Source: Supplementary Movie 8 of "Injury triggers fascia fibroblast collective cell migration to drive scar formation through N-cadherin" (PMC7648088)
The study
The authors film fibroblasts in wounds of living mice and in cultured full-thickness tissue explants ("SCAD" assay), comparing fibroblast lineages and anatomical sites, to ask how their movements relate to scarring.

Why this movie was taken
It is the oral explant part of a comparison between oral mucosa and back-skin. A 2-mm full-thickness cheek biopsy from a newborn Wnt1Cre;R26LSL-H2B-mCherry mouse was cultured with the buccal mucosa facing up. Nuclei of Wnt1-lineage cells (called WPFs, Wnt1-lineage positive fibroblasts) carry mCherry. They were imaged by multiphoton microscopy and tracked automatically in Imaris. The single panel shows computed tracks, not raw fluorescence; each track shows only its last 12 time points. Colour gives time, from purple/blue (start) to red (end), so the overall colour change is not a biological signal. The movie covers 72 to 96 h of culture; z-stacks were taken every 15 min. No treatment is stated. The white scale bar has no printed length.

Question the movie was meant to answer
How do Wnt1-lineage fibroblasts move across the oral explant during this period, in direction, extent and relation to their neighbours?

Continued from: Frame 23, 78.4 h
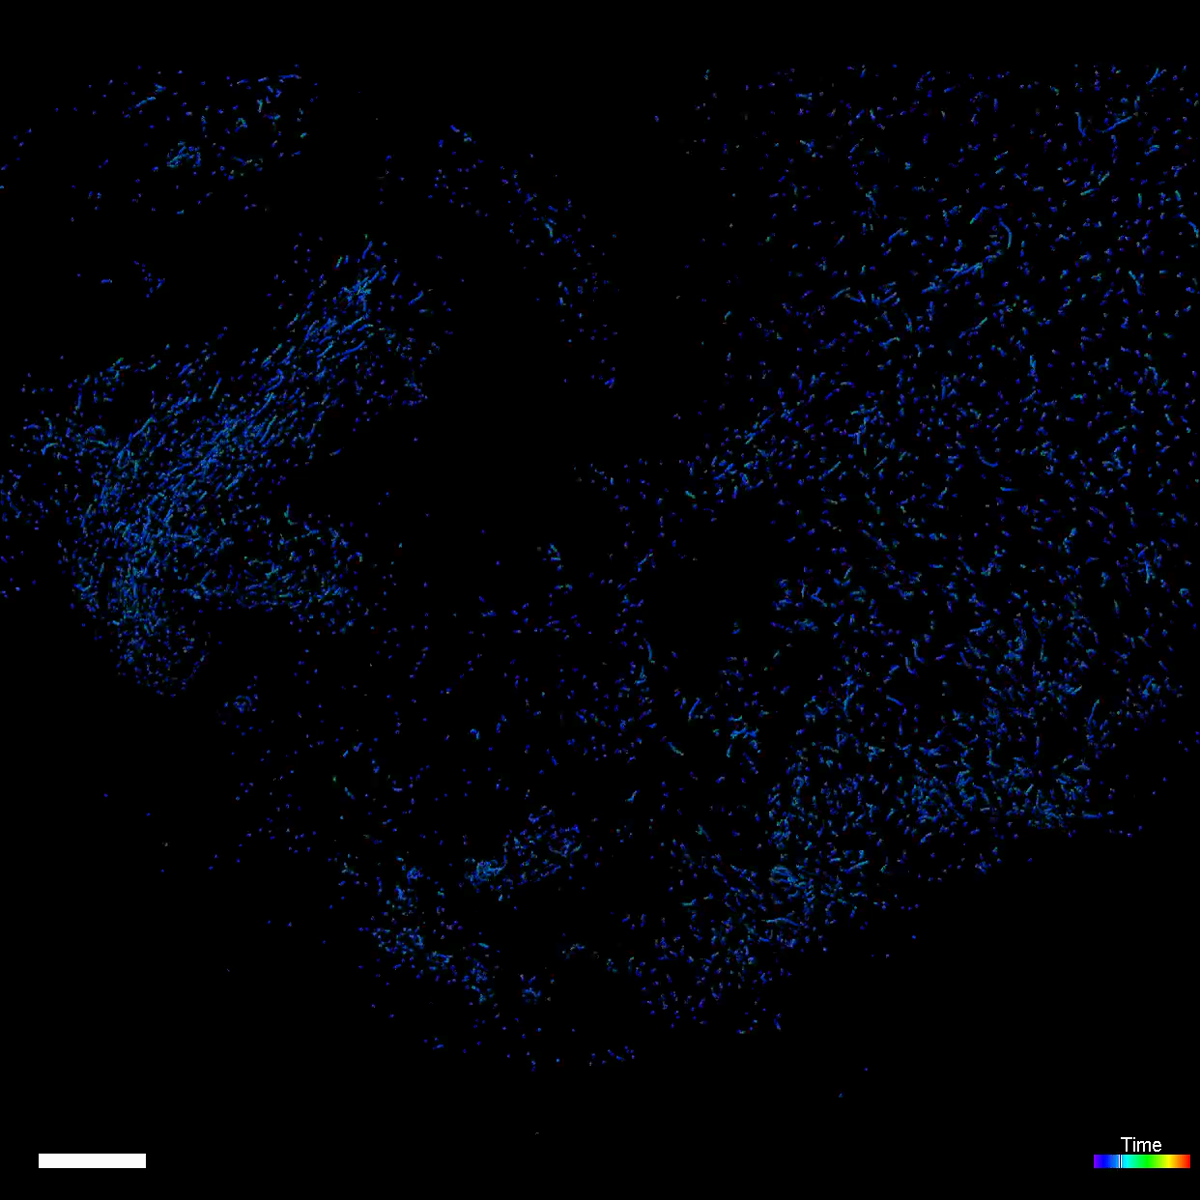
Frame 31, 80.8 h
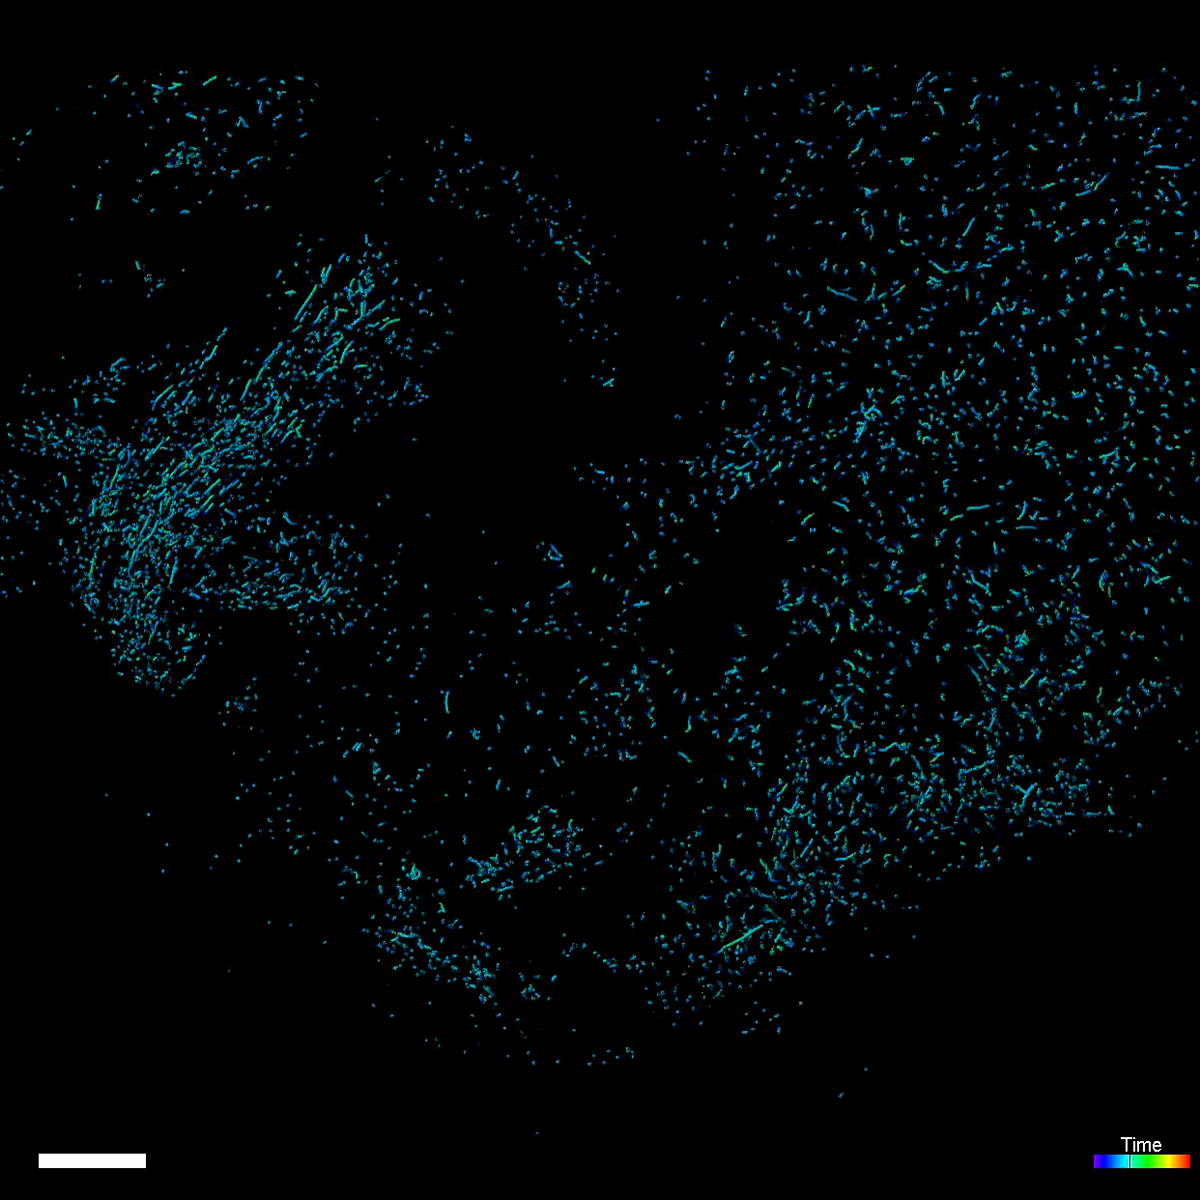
WPFs along the dense aggregate's upper arm and core now draw longer paths within the track window, while the rest of the explant stays mostly confined. Several cells draw long, straight, parallel streaks that lengthen steadily after about 79.3 h. Because each track keeps only its last three hours or so, this suggests faster or more persistent movement, not simply accumulated history, although a display refresh early in the interval makes the size of the change uncertain. Most long arm tracks extend toward the arm's upper end, away from the core, but a minority extend the opposite way, and core tracks run in both directions. Cells passing one another along a common axis are hard to explain by matrix carrying everyone together; individual crawling along an aligned guide is more likely, though layers at different depths could also shift differently.

In the loose population, neighbours still move short distances in mixed directions, and isolated longer tracks, including one near the lower edge, recruit no obvious followers. The aggregate's outline and the sparse centre persist, so stronger local movement has not become tissue-wide convergence.

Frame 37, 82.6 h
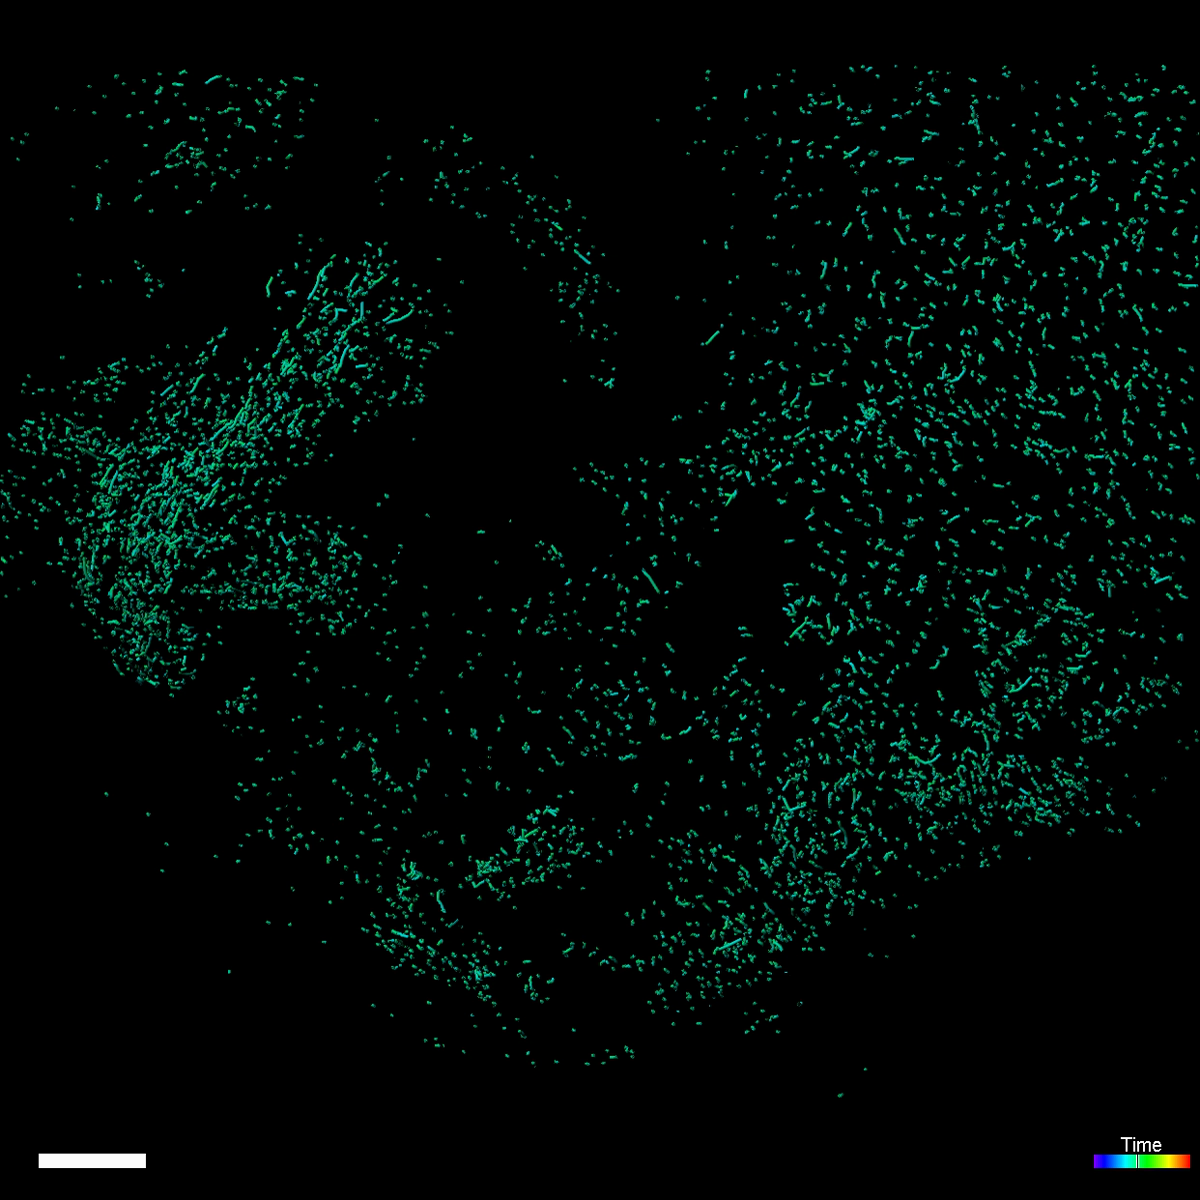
WPFs in the aggregate's arm and core keep moving along their shared axis, while most of the explant shows only short tracks. At 82.6 h the display refreshes and older trail remnants vanish, so the sudden shortening of many tracks is not a slowdown. Long parallel streaks survive in the arm and core, which supports real, sustained movement there. Most arm cells still extend toward the arm's upper end, with a minority going the other way. The lower core and tip now look shorter and more mixed, so ordered movement probably weakens toward the tip. Lingering trails may also have exaggerated the faster travel I suggested at 80.8 h.

A slow collective movement has meanwhile built up in the loose population. Since 75.3 h, the loose field and the crowded lower region have shifted together by about half a nuclear length, mainly away from the lower free edge, while the aggregate has stayed in place. Whole matrix is therefore probably being drawn inward there, possibly by cell traction, beneath the cells' own short movements. A few cells, including some beside the inner gaps, draw longer paths that their neighbours do not follow, as expected of individual crawling.

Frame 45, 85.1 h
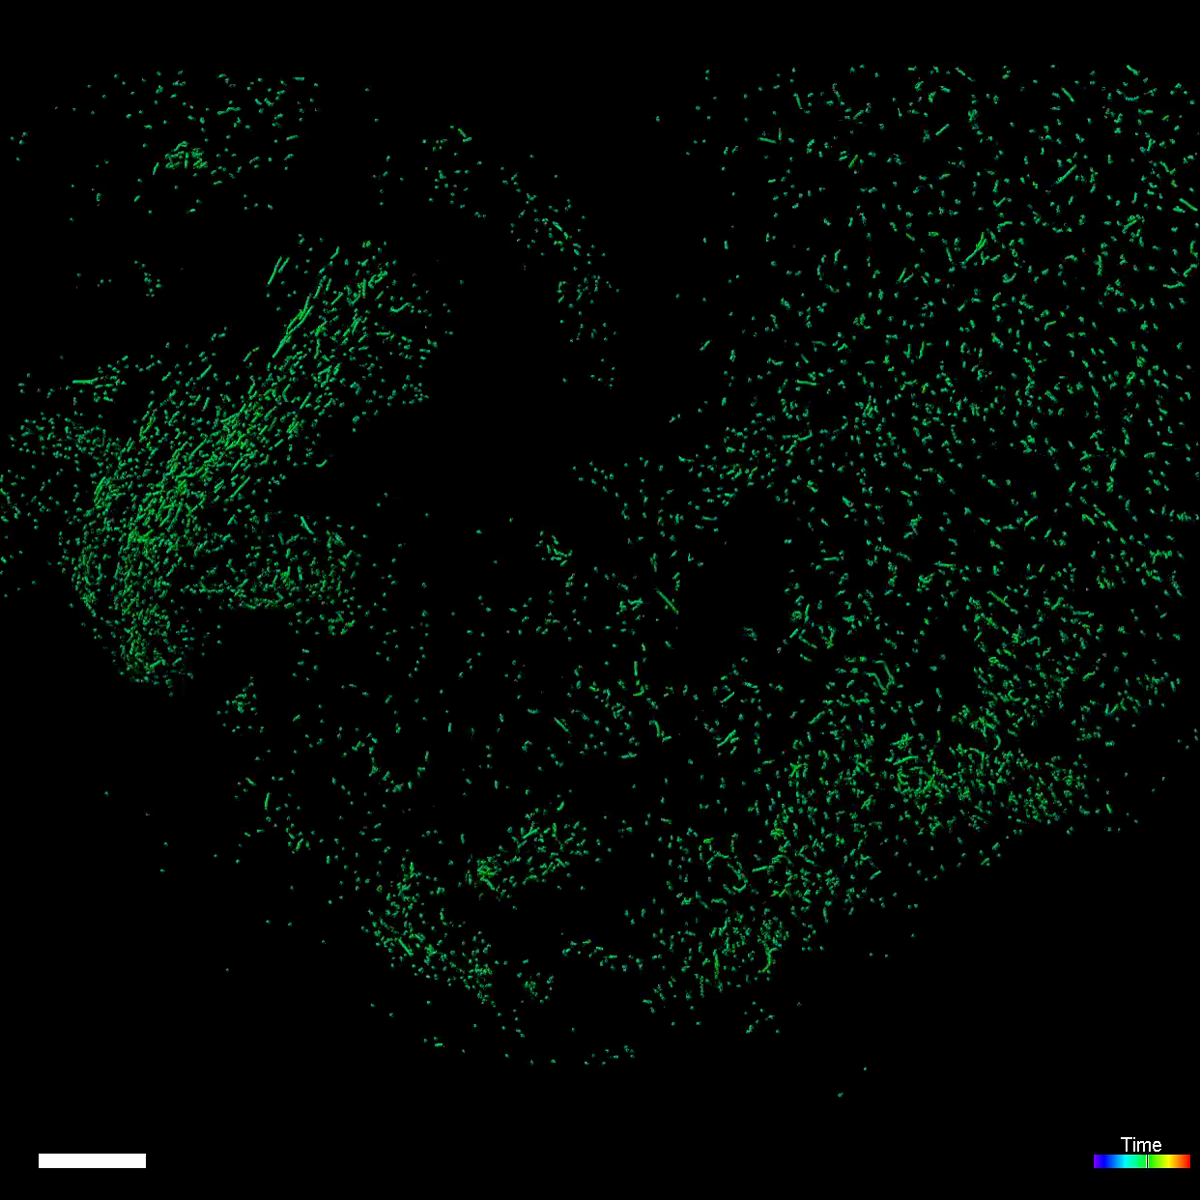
WPFs in the dense aggregate keep moving along its arm and core, and their alignment now looks better ordered. Most of the three-hour track window has been renewed since 82.6 h, yet parallel streaks run almost continuously from the upper arm into the core, so new movements keep following the old axis. Most growing tracks in the arm still extend toward its upper end; core cells go both ways. The longest, straightest paths lie along the arm's outer flank, while cells on its inner flank, in the side arm and in the tip move less. Such uneven travel argues against the arm shifting as one rigid block. It could come from fibroblasts crawling along aligned collagen, or from matrix under tension that shears or stretches unevenly.

In the loose population, including the crowded region near the lower edge, individual movements stay mostly short, and the whole region continues its slow drift away from the lower edge. A few cells beside the inner gaps draw long or sharply bent paths without their neighbours following, probably by crawling individually. The aggregate has neither dispersed nor visibly recruited cells across the sparse centre.

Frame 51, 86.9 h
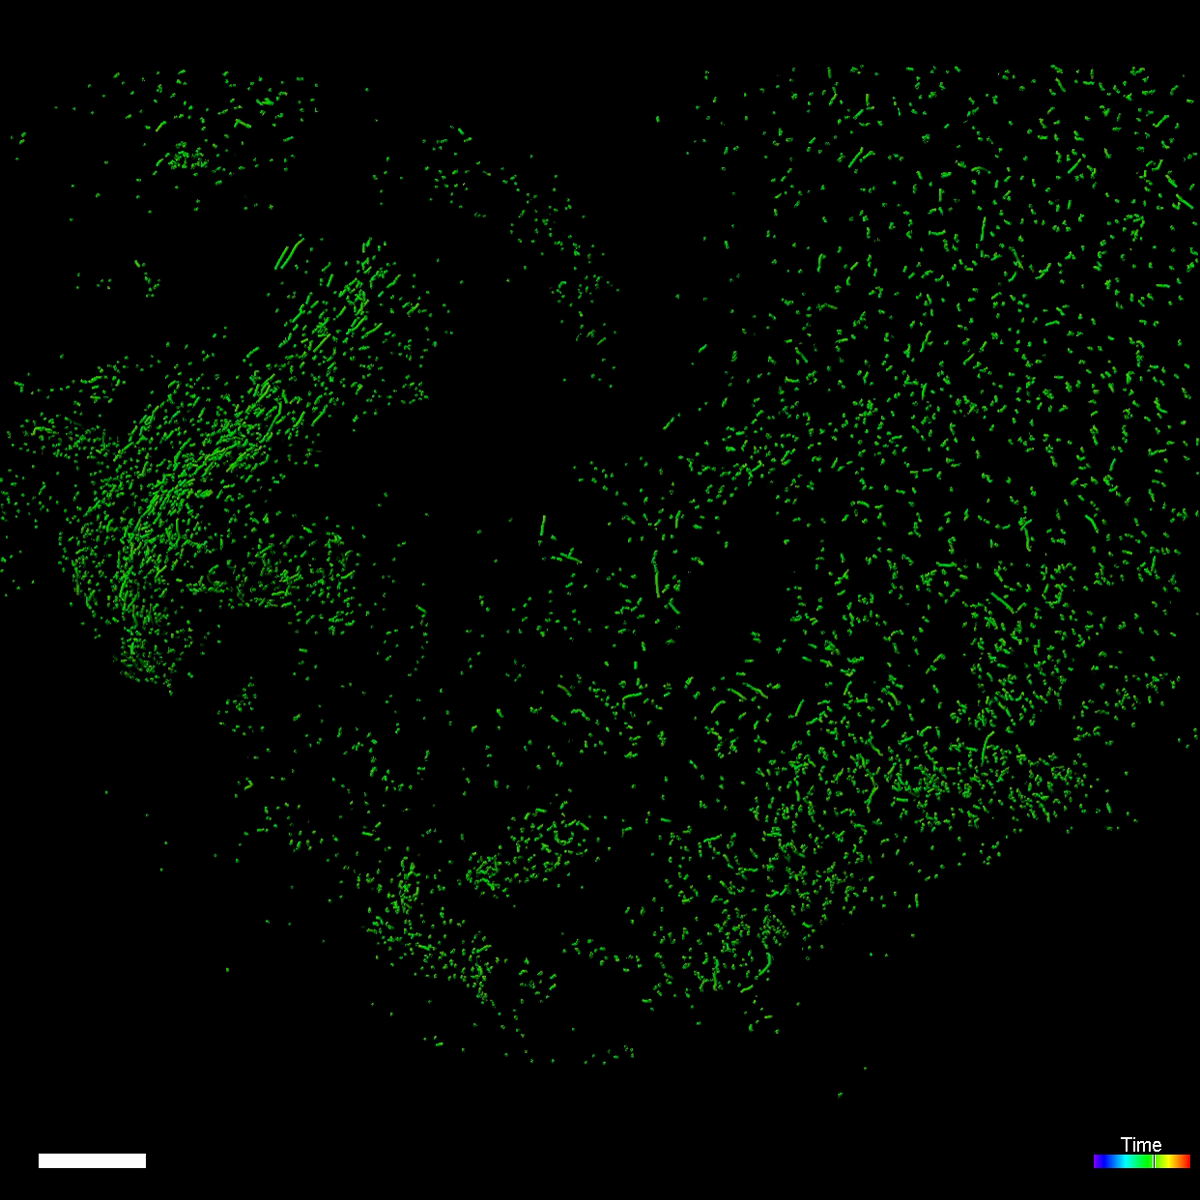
WPFs in the dense aggregate keep moving along its shared axis, with long parallel paths about as common in the core as in the arm. Streaks in the core are crowded and continue round the bend into the lower core, while the very longest paths on the arm's outer flank have shortened. Those cells may have slowed, or their tracks may have ended; a display refresh at 86.3 h also cleared old trails. The fast outer flank I described at 85.1 h was therefore temporary, although the common axis persists, as expected if an aligned guide steers cells that speed up and slow down independently.

A pair of parallel tracks beside the outer arm shows the arm's usual direction clearly: both ends creep toward the arm's upper end, away from the core. If these are the same two cells throughout, they are moving outward, as are most growing tracks in the arm over this interval. In the core, cells still extend both ways.

In the loose population, a few WPFs draw new long paths beside the inner gap and in the crowded lower region. Their neighbours do not follow, so individual crawling still fits these cells best, on top of the region's slow shared drift.

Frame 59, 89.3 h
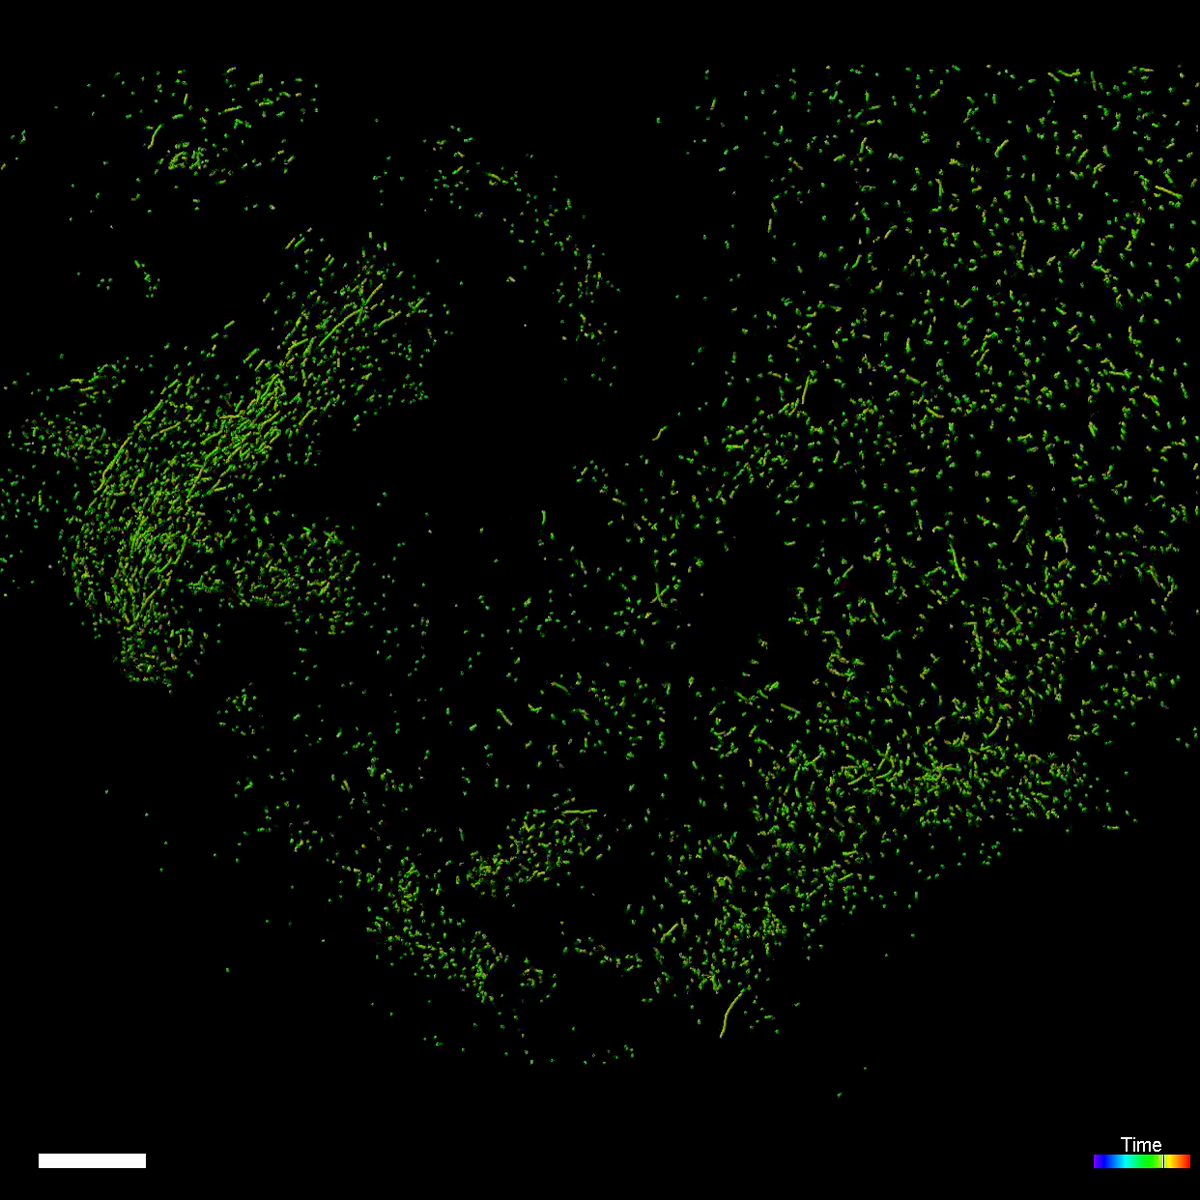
WPFs in the dense aggregate keep moving along the same curved axis, but the cells moving farthest have changed again. Most of the three-hour track window has turned over since 86.9 h, yet long parallel streaks still run from the upper arm through the core, and new long paths follow the core's outer curve. At least one of these extends toward the tip, opposite to the outward travel that still predominates in the arm. A lasting axis used in both directions by changing cells favours a structural guide, probably aligned collagen or sustained matrix tension, over a single attracting signal. The pair beside the outer arm has left much shorter tracks, as if they slowed after moving outward.

Elsewhere, most movement remains short. One WPF at the lower edge steadily extends its track toward the free margin without followers, against the loose region's slow inward drift. Beside the inner gap, a cell's long track shrinks toward its lower end, consistent with a run followed by a pause, unless tracking was lost. Such intermittent solo runs fit individual crawling. The aggregate still neither spreads nor visibly gathers cells.

